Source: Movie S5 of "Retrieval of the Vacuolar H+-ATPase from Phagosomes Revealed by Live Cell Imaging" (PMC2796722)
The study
The authors feed yeast to living Dictyostelium discoideum amoebae and film where the vacuolar H+-ATPase (V-ATPase, a proton pump that acidifies internal compartments) goes as phagosomes, the compartments holding swallowed particles, mature. Yeast are used because they are large and keep their shape.

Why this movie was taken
It follows late stages of phagosome processing. Cells (strain AX2-214) express VatM-GFP (green, a transmembrane subunit of the V-ATPase) and mRFP-LimEΔ (red, a probe for filamentous actin). They were mixed with living Saccharomyces cerevisiae 2 to 4 h earlier and lie under a thin agarose layer. No fluorescent label on the yeast is mentioned for this experiment. At the start the cell contains several yeast phagosomes outlined in green. Single two-colour view, spinning-disk-type confocal (Perkin-Elmer UltraView, 100x objective). The paper gives 0.5 or 1 s between images for this microscope, without saying which applies here. No clock or scale bar is visible in the two frames checked.

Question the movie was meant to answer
How do the V-ATPase and filamentous actin at individual phagosomes change over time, and what happens to those phagosomes?

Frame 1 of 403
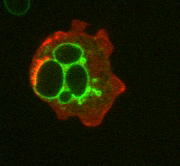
This Dictyostelium amoeba has swallowed several yeast, and each now sits in its own membrane-bound phagosome. The V-ATPase, reported by VatM-GFP, pumps protons into such compartments, so digestive enzymes work in an acidic lumen. From other work, the pump arrives early after uptake, is later retrieved so the lumen neutralises, and indigestible remains are finally exocytosed, often after actin gathers on the late compartment. The movie asks how pump loss, actin arrival and phagosome fate follow one another.

At this moment three large phagosomes and one smaller compartment carry continuous VatM rims, so all still hold the pump and are probably acidic, though pH is not measured. The smaller one may be a yeast cut off-centre or another vacuole. VatM-rich vesicles and tubules cluster against them; these could be endosomal membranes or contractile vacuole, which also carries the pump.

LimEΔ marks actin at the cortex and in the protrusions. Only the largest phagosome, pressed near the plasma membrane, has a dense actin patch along its cortex-facing side, where its VatM rim looks weaker. This may be an early phagosome coat or just thickened cortex; one frame cannot tell. The faint ring outside the cell is probably an uningested or released yeast with an autofluorescent wall.

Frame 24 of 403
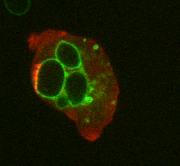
The largest phagosome keeps its actin patch while the cell repolarises around it. Over these 23 frame intervals (about 12 to 23 s if the stated rates apply), the side protrusions retract and the cell elongates, with actin-rich protrusions at two opposite ends. The dense LimEΔ signal stays against the same phagosome face and withdraws slightly from one shoulder. That persistence favours a phagosome-anchored structure over passing cortical thickening, although a stable adhesion between phagosome and cortex could look the same. VatM can still be traced beneath the patch, so my earlier impression of a weaker rim there does not establish pump loss.

The three large phagosomes keep continuous VatM rims. The small compartment is the first to change: its rim dims by about a quarter relative to the upper phagosome's, which may be early pump loss, though a small focus change could contribute. The third phagosome, beside it, turns and separates from the upper one, probably shifted by cytoplasmic flow or cytoskeletal forces. The VatM-rich tubules and vesicles beside them rearrange within seconds, and small vesicles move through the peripheral cytoplasm; their contacts do not show whether they fuse with or bud from the phagosomes.

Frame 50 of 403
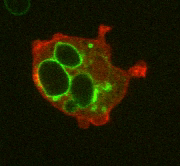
The amoeba still holds its yeast, and the third phagosome and the small compartment are now beginning to lose V-ATPase. By frame 48 the third one's rim carries about three quarters, and the small one's about half, of the VatM on the upper phagosome, after starting nearly equal. The neighbouring rims stay strong in the same plane, so general bleaching does not explain it; a local focus shift could still contribute. VatM-rich vesicles gather between the phagosomes and along the third one's side, where retrieved pump might collect. Small bulges also dot the upper phagosome before becoming inconspicuous; they could be docked vesicles, fusion or budding.

The actin on the largest phagosome is redistributing. LimEΔ first stays compact on the cortex-facing side, then extends toward the phagosome's lower pole as the compartment tilts, and ends thinner and more diffuse. Movement with the turning membrane would fit a phagosome-bound coat, but spreading along a stationary cortex is also possible. VatM remains continuous beneath it, so actin and the pump still coexist there.

Meanwhile, the cell shortens its earlier end protrusions and extends two narrow, actin-rich ones from the opposite flank, showing rapid cortical remodelling without visible phagosome release.

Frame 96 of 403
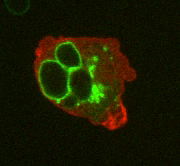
The third phagosome goes on losing its V-ATPase, while its two large neighbours keep theirs. Its VatM rim becomes patchy and dotted with small puncta, then very faint along its free side; the bright line where it touches the other two phagosomes may belong largely to their membranes. The small compartment beside it is further along, with a rim at about 40% of the upper phagosome's. Over the same interval (about 23 to 46 s), VatM-rich membrane against the third phagosome grows from a narrow strip into a grape-like cluster of vesicles. This fits pump retrieval in budding vesicles, but I cannot resolve buds leaving; endosomes or contractile vacuole membranes could also gather there, and a focus shift could contribute. LimEΔ has not accumulated on this phagosome, so the pump loss is not accompanied by a detectable actin coat.

The largest phagosome's actin patch shrinks and largely fades while its VatM rim stays strong, weakening my case for a stable coat. At the cell edge, narrow protrusions give way to rounded, bleb-like bulges, then an actin-rich protrusion.

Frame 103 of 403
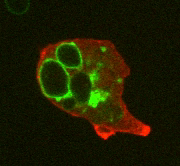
The third phagosome has probably lost most of its V-ATPase, and the changing contacts now make this clearer. As the upper phagosome separates from it, the strong VatM line stays with the upper one, and the third phagosome's newly exposed face carries almost none. Focus shift is a less likely explanation, since its outline stays distinct beside two sharply rimmed neighbours. The VatM-rich vesicles against its far side pack into a denser mass, consistent with retrieved pump collecting there, though no bud is seen leaving and local endosomes or contractile vacuole membrane could contribute. LimEΔ still forms no coat on it, so if actin arrives, it follows pump loss.

Within about 3.5 to 7 s, the cell draws its broad protrusion into a narrow arm with actin concentrated at the tip. A second protrusion emerges at its base, with LimEΔ surrounding a darker centre; it may be a ruffle or macropinocytic cup. The opposite bulges shrink, indicating a shift in polarity.

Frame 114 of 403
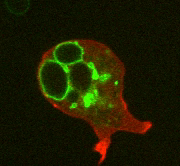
The third phagosome stays depleted of V-ATPase while the pump-rich membranes around it remain mobile. As the upper phagosome turns and comes back against it, VatM again marks their contact, but this line probably belongs to the upper membrane, since most of the third one's free side remains nearly bare. LimEΔ has still not built a coat there, so pump loss continues to lead actin.

The VatM cluster beside it loosens into two groups with a string along its shoulder, and ring-shaped vesicles appear near the phagosome junctions and along the cell flank. Their resolvable lumens make them larger than typical retrieval carriers, so they are more probably endosomes or contractile vacuole elements, perhaps receiving recycled pump. No budding or fusion is resolved.

Within about 5.5 to 11 s, the second protrusion loses its dark centre, fills with actin and stretches into a narrow projection. My macropinocytic-cup suggestion now looks unlikely, as no vesicle is seen closing inward. The neighbouring arm keeps a smaller actin tip.

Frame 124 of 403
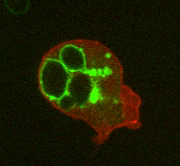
The amoeba now pushes out its flank by blebbing, where cytoplasmic pressure probably lifts the plasma membrane off the actin cortex. A rounded bulge appears between frames 116 and 117 (about 0.5 to 1 s), while a LimEΔ line, probably the old cortex, remains across its base. Further bulges form beside it by frame 121. They gain thin LimEΔ rims as the basal line weakens, which fits a new cortex assembling while the old one is dismantled. VatM vesicles have not entered them. From other work, confinement under agarose favours blebbing. Meanwhile, the narrow actin-filled projection loses most of its LimEΔ signal and withdraws, at least from this focal plane.

The third phagosome remains depleted of V-ATPase and still has no actin coat. Beside it, the loose VatM vesicle group joins the string in a row reaching the upper phagosome's junction, while the lower cluster compacts. This shows active regrouping of pump-rich membranes, but neither fusion nor pump delivery is resolved.

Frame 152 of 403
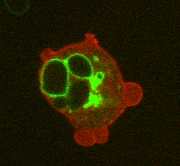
The third phagosome stays depleted of V-ATPase, and so does the small compartment beside it. Neither has gained a LimEΔ coat some 28 to 56 s after the loss was clear at frame 96, so actin assembly does not follow pump loss immediately. The VatM row outside the phagosome folds into its junction with the upper one. By frames 147 to 152 it nearly bridges to the lower cluster, with a ring-shaped vesicle against it. The pump therefore stays abundant next to a bare membrane, so the depletion is unlikely to reflect a local shortage; selective retrieval without redelivery is more probable, though neither is resolved. The other two large phagosomes keep their rims.

The cell meanwhile blebs on several sides instead of favouring one front, and becomes rounder. The first flank bulges merge into a broad, vesicle-poor lobe that flattens before a new spherical bleb appears there between frames 147 and 152. Other rounded bulges form at the lower end and beside the largest phagosome, suggesting widespread cortical weakening or raised internal pressure.

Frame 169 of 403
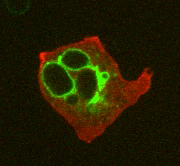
The amoeba now converts its flank bleb from a pressure-driven bulge into an actin-driven protrusion. LimEΔ concentrates at one corner of the bleb by frame 155 and builds a dense tip by frame 161, as the lobe stretches into a curved arm. This suggests local actin polymerisation has taken over. The tip then forks around a small gap and its actin weakens by frame 169, with no vesicle seen closing inward. The lower blebs merge and taper, while LimEΔ sharpens the opposite corners, consistent with cortex reassembly and renewed tension.

The VatM cluster appears tethered to the upper phagosome. As that phagosome turns away, a beaded strand spans the gap, fades at frame 163, then reappears as a tubule-like link that thickens. Membrane continuity or mere docking could explain this, so pump transfer remains unproven. VatM hugs the third phagosome's outer side, but its other faces stay nearly bare. No LimEΔ coat appears there, about 36 to 73 s after clear pump loss.

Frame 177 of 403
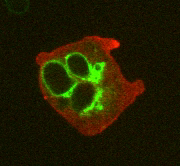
The pump-rich membranes beside the third phagosome now divide between two neighbours, within about 4 to 8 s. As the upper phagosome turns and the third shifts away from it, most of the upper VatM mass, with its ring-shaped vesicle, stays against the upper phagosome's flank. This strengthens the case for a physical tether there, though not for membrane fusion. The link to the lower group thins and largely parts by frame 177, while that group opens into a mesh along the third phagosome's outer side. A VatM wedge also builds up between the third and largest phagosomes. The third phagosome's newly exposed upper face is nearly bare and has no LimEΔ coat, so it remains depleted despite these contacts.

At the cortex, a small bleb rounds up beside the largest phagosome and its LimEΔ signal then weakens. The former flank arm shortens and rounds, while the upper corner extends a narrow, actin-dense protrusion, so protrusive activity has switched sites.

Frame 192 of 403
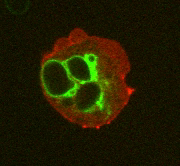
The amoeba switches back from actin-driven protrusion to blebbing and rounds up, within about 7.5 to 15 s. Between frames 179 and 182 the concave flank beside the actin-dense tip balloons outward, with a LimEΔ line left at its base, probably the old cortex. That line is gone by frame 185 and the tip's actin disperses, leaving a smooth, vesicle-poor lobe. In other work on confined Dictyostelium, concave edges favour blebs because membrane tension there pulls outward. Two more blebs rise in succession above the largest phagosome, while the other arm shrinks to a small actin-rich point. LimEΔ foci along the lower edge may be adhesion or retraction sites.

The VatM mass flattens along the upper phagosome's flank and its ring-shaped vesicle moves to the shoulder, so the tether persists. The mesh beside the third phagosome thins, and the VatM wedge next to the largest opens into a small ring-shaped vesicle. The third phagosome remains depleted without an actin coat, about 48 to 96 s after clear pump loss.

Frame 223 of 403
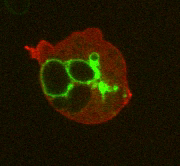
The third phagosome now parts from the pump-rich membranes beside it. As it slides beneath its neighbours, the outer VatM mesh compacts by frame 207, then is left behind in the cytoplasm and stretches toward the flank. The exposed face is nearly bare, so much of the earlier signal there came from adjacent membranes. No redelivery of the pump is evident. Its outline also softens after frame 213, so partial defocus may contribute. LimEΔ still forms no coat, about 64 to 127 s after clear pump loss.

The upper phagosome keeps its VatM rim and carries its attached mass and ring-shaped vesicle through a turn, supporting a durable tether. The small ring beside the largest phagosome is no longer distinguishable by frame 207; fusion, collapse or leaving focus are all possible.

Meanwhile, blebs and actin-rich points alternate around the cortex. The flank projection retracts to a LimEΔ-rich corner, while a bleb above the largest phagosome gains an actin spike, again suggesting polymerisation following pressure-driven expansion.

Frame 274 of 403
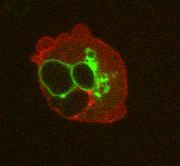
The third phagosome now begins to recruit filamentous actin, well after losing its V-ATPase. At frame 257 its boundary still lacks distinct LimEΔ patches; by frame 265 two compact puncta mark the side facing the VatM vesicles, and by frame 274 patches line that side and its junction with the cortex. Clear pump loss at frame 96 therefore precedes detectable actin by about 80 to 169 s. The patches probably report local polymerisation starting a late-phagosome coat, although the cortical one could be ordinary cortex. In other work, WASH-driven actin helps retrieve the pump, so weaker, earlier actin cannot be excluded.

VatM vesicles regroup beside the upper phagosome, whose rim persists, as does the largest's. A small ring beside the largest is visible again by frame 240, so leaving focus may explain its earlier disappearance. The depleted small compartment now looks almost continuous with the third; it could contain a yeast bud. Blebbing continues, without phagosome release.

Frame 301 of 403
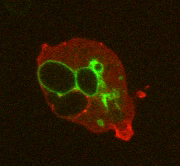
The third phagosome now builds a partial actin coat, then repeatedly thins and rebuilds it. The earlier patches join by frames 276 to 280 into a thick, nearly continuous arc over most of its cytoplasm-facing side, including its junction with the upper phagosome, where LimEΔ is about twice the cytosolic level. The arc breaks into patches by frames 284 to 287, re-forms as a thinner curve by 290 to 298 and is dimmer at frame 301, over about 13.5 to 27 s in all. Because it follows the phagosome away from the cortex, it is phagosome-linked actin, probably maintained by cycles of local polymerisation and disassembly, although focus shifts could add flicker. The lumen has two lobes joined at a waist, consistent with the small compartment holding a bud of the same yeast. VatM stays absent from most of this membrane, while the other two large phagosomes keep their rims.

The VatM cluster beside the upper phagosome spreads and sends strands toward the cell's lower end, perhaps pulled along microtubules or carried by flow. A bleb rises there by frame 283, then flattens as a neighbouring lobe becomes a strongly actin-rich protrusion. The upper blebs are absorbed, so the cell shifts polarity. The actin-rich body outside its flank is probably a projection continuing out of focus.

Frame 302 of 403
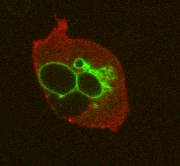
The amoeba has reorganised too much for a single 0.5 to 1 s step, so recording was probably interrupted here; the elapsed time is unknown, and frame counts should not be used to time events across this point. Over the gap the cell reversed polarity: the strongly actin-rich lower protrusion shrank to a small stub, and a broad arm with a LimEΔ-rich tip grew from the opposite end.

The third phagosome remains depleted of V-ATPase and has not been released; the small compartment still joins it as a second lobe. Its partial actin coat has disappeared from the cytoplasmic face, leaving mainly spots where the compartment meets the cortex, which may be ordinary cortical actin. The coat was therefore taken apart before any visible release, at a time the gap hides, though a small focus change could conceal some of it.

The other two phagosomes keep their VatM rims. The upper one has tilted, and the strands that had spread downward are now gathered along its flank, with a ring-shaped vesicle near the largest phagosome, again consistent with a durable tether.

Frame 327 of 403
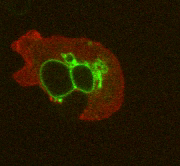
The amoeba now exocytoses the third phagosome, which lost its V-ATPase long before, and the small compartment opens with it. A thin LimEΔ-marked cortex at first closes their outer side; it fades from about frame 306, is missing over the smaller lobe by frame 317, and from frame 318 the cytoplasm ends at lips around a single open cavity. Shared opening strengthens the idea that both lobes are one phagosome around a budded yeast. This fits fusion with the plasma membrane, though the fusion pore is unresolved. A very faint body still lies in the cavity, so release starts as an opening rather than an ejection. LimEΔ forms no continuous coat as the compartment opens, so the earlier partial coat need not persist to the moment of fusion; in other work this route of release still requires actin and WASH [PMC5900056]. Actin foci appear at both lips, with a VatM spot beside one; these may reflect local remodelling.

The other two phagosomes keep their VatM rims and stay inside, consistent with release of only the pump-depleted compartment. Meanwhile, actin-rich protrusions and bleb-like bulges form on the flank beside the largest phagosome, as the opposite arm retracts.

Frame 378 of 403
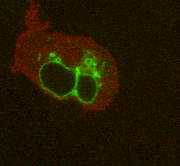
The amoeba completes exocytosis of the pump-depleted phagosome by drawing away from the released yeast rather than throwing it out. A very faint two-lobed body, probably the autofluorescent yeast with its bud, stays where the compartment was as the cell withdraws. It carries no distinct LimEΔ signal, so my out-of-focus cytoplasm alternative is now unlikely. The cavity keeps its curve until about frame 356, then flattens quickly as the lower lip draws back; by frame 378 (about 25 to 51 s after frame 327) only a shallow notch, about a third of its former area, remains. LimEΔ shows only transient foci near the lip, with no ring or coat, so cortical tension and cell movement could close the pocket without a persistent actin coat.

The upper phagosome turns and shifts into the vacated space. It and the largest phagosome keep continuous VatM rims, supporting selective release. The VatM mass beside the upper one opens into ring-shaped vesicles but stays attached; a VatM-rich patch also appears at the lower junction by frame 369, perhaps regrouped vesicles.

On the opposite flank, a rounded bulge fills the gap between protrusions, then a branched projection extends, its tip LimEΔ-rich at frame 369.

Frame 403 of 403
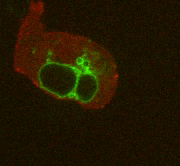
The amoeba closes the exocytosis site and keeps its two remaining phagosomes in a pump-bearing state. Over about 12.5 to 25 s, the shallow notch smooths into the cell outline with only faint LimEΔ along it, so cortical tension and cytoplasmic flow probably finish the closure. The released yeast remains beside the closed edge as a very faint body. Both phagosomes retain continuous VatM rims without an encircling actin coat, supporting individual rather than cell-wide timing of pump loss and release.

The largest phagosome loses its concave shoulder by frame 391 and becomes oval; a stiff, perhaps budded yeast turning within the focal plane is more likely than digestion at this speed. VatM vesicles on its top regroup, leaving a stalk-like link by frame 403, while ring-shaped vesicles pack toward the junction of the two phagosomes. Budding and fusion remain unresolved.

LimEΔ brightens at the opposite projection's tip, which then thickens into an arm, indicating renewed polarity. For the third phagosome, the sequence was pump loss, a partial and transient actin coat, then exocytosis.

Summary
The amoeba matures each yeast phagosome on its own schedule: it withdraws the V-ATPase from one compartment, then exocytoses it while its neighbours keep the pump. Times assume 0.5 to 1 s per frame. At the start, three large phagosomes and a small compartment all carry VatM. The small one begins to dim by frame 24 and the third phagosome by about frame 48; both are largely depleted by frames 96 to 103 (about 50 to 100 s from the start), as VatM-rich vesicles mass alongside, which fits retrieval in vesicles. LimEΔ puncta appear at about frames 262 to 265, some 83 to 169 s after frame 96, and join by frame 280 into a partial coat that thins and rebuilds until frame 301. A recording gap of unknown length follows. By frame 318 the third phagosome and the small compartment open together as one cavity, which flattens mostly between frames 356 and 368 and is nearly smooth by frame 403, about 42 to 85 s after opening. A faint two-lobed body, probably the released yeast with its bud, stays outside. Meanwhile the cell alternates between blebs and actin-driven protrusions and reverses polarity.

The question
For one phagosome the movie gives the order: V-ATPase loss (from before frame 50 to about 103), a lag without detectable actin (to about 260), a partial actin coat (262 to 301), then exocytosis (opening by 318). At its fullest, the coat covers about 80% of the cytoplasm-facing side. It is gone at frame 302, so it was dismantled before visible release, but the gap hides when and whether a fuller coat formed in between. Another cell from the same study (Movie S6) shows the same order, with a transient coat. The other two large phagosomes keep the pump and stay inside; the largest loses its early actin patch without losing VatM. The fusion pore, pump-carrying buds and lumenal pH are not seen.

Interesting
1. The third phagosome and the small compartment lose VatM in overlapping periods, look like one two-lobed lumen from about frame 253, open together and leave a two-lobed body outside. This suggests one phagosome around a budded yeast, although the small lobe dims first. Confidence is fairly high that they are linked, moderate that it was one membrane from the start. Z-stacks with labelled yeast wall and a lumenal dye would test this.

2. The VatM vesicle mass follows the upper, pump-bearing phagosome through its turns, yet does not refill the adjacent bare membrane. This suggests selective tethering and a block on redelivery. Confidence is moderate for tethering, low for membrane continuity or a block. Photoactivated VatM, a contractile vacuole marker such as dajumin, and microtubule depolymerisation would test it.

3. Flank blebs later gain LimEΔ-rich tips (frames 152 to 169), so pressure may open sites that actin polymerisation then exploits. Confidence is fairly high for the sequence, low for causation. Varying agarose stiffness, inhibiting Arp2/3 or using myosin II mutants would test this.

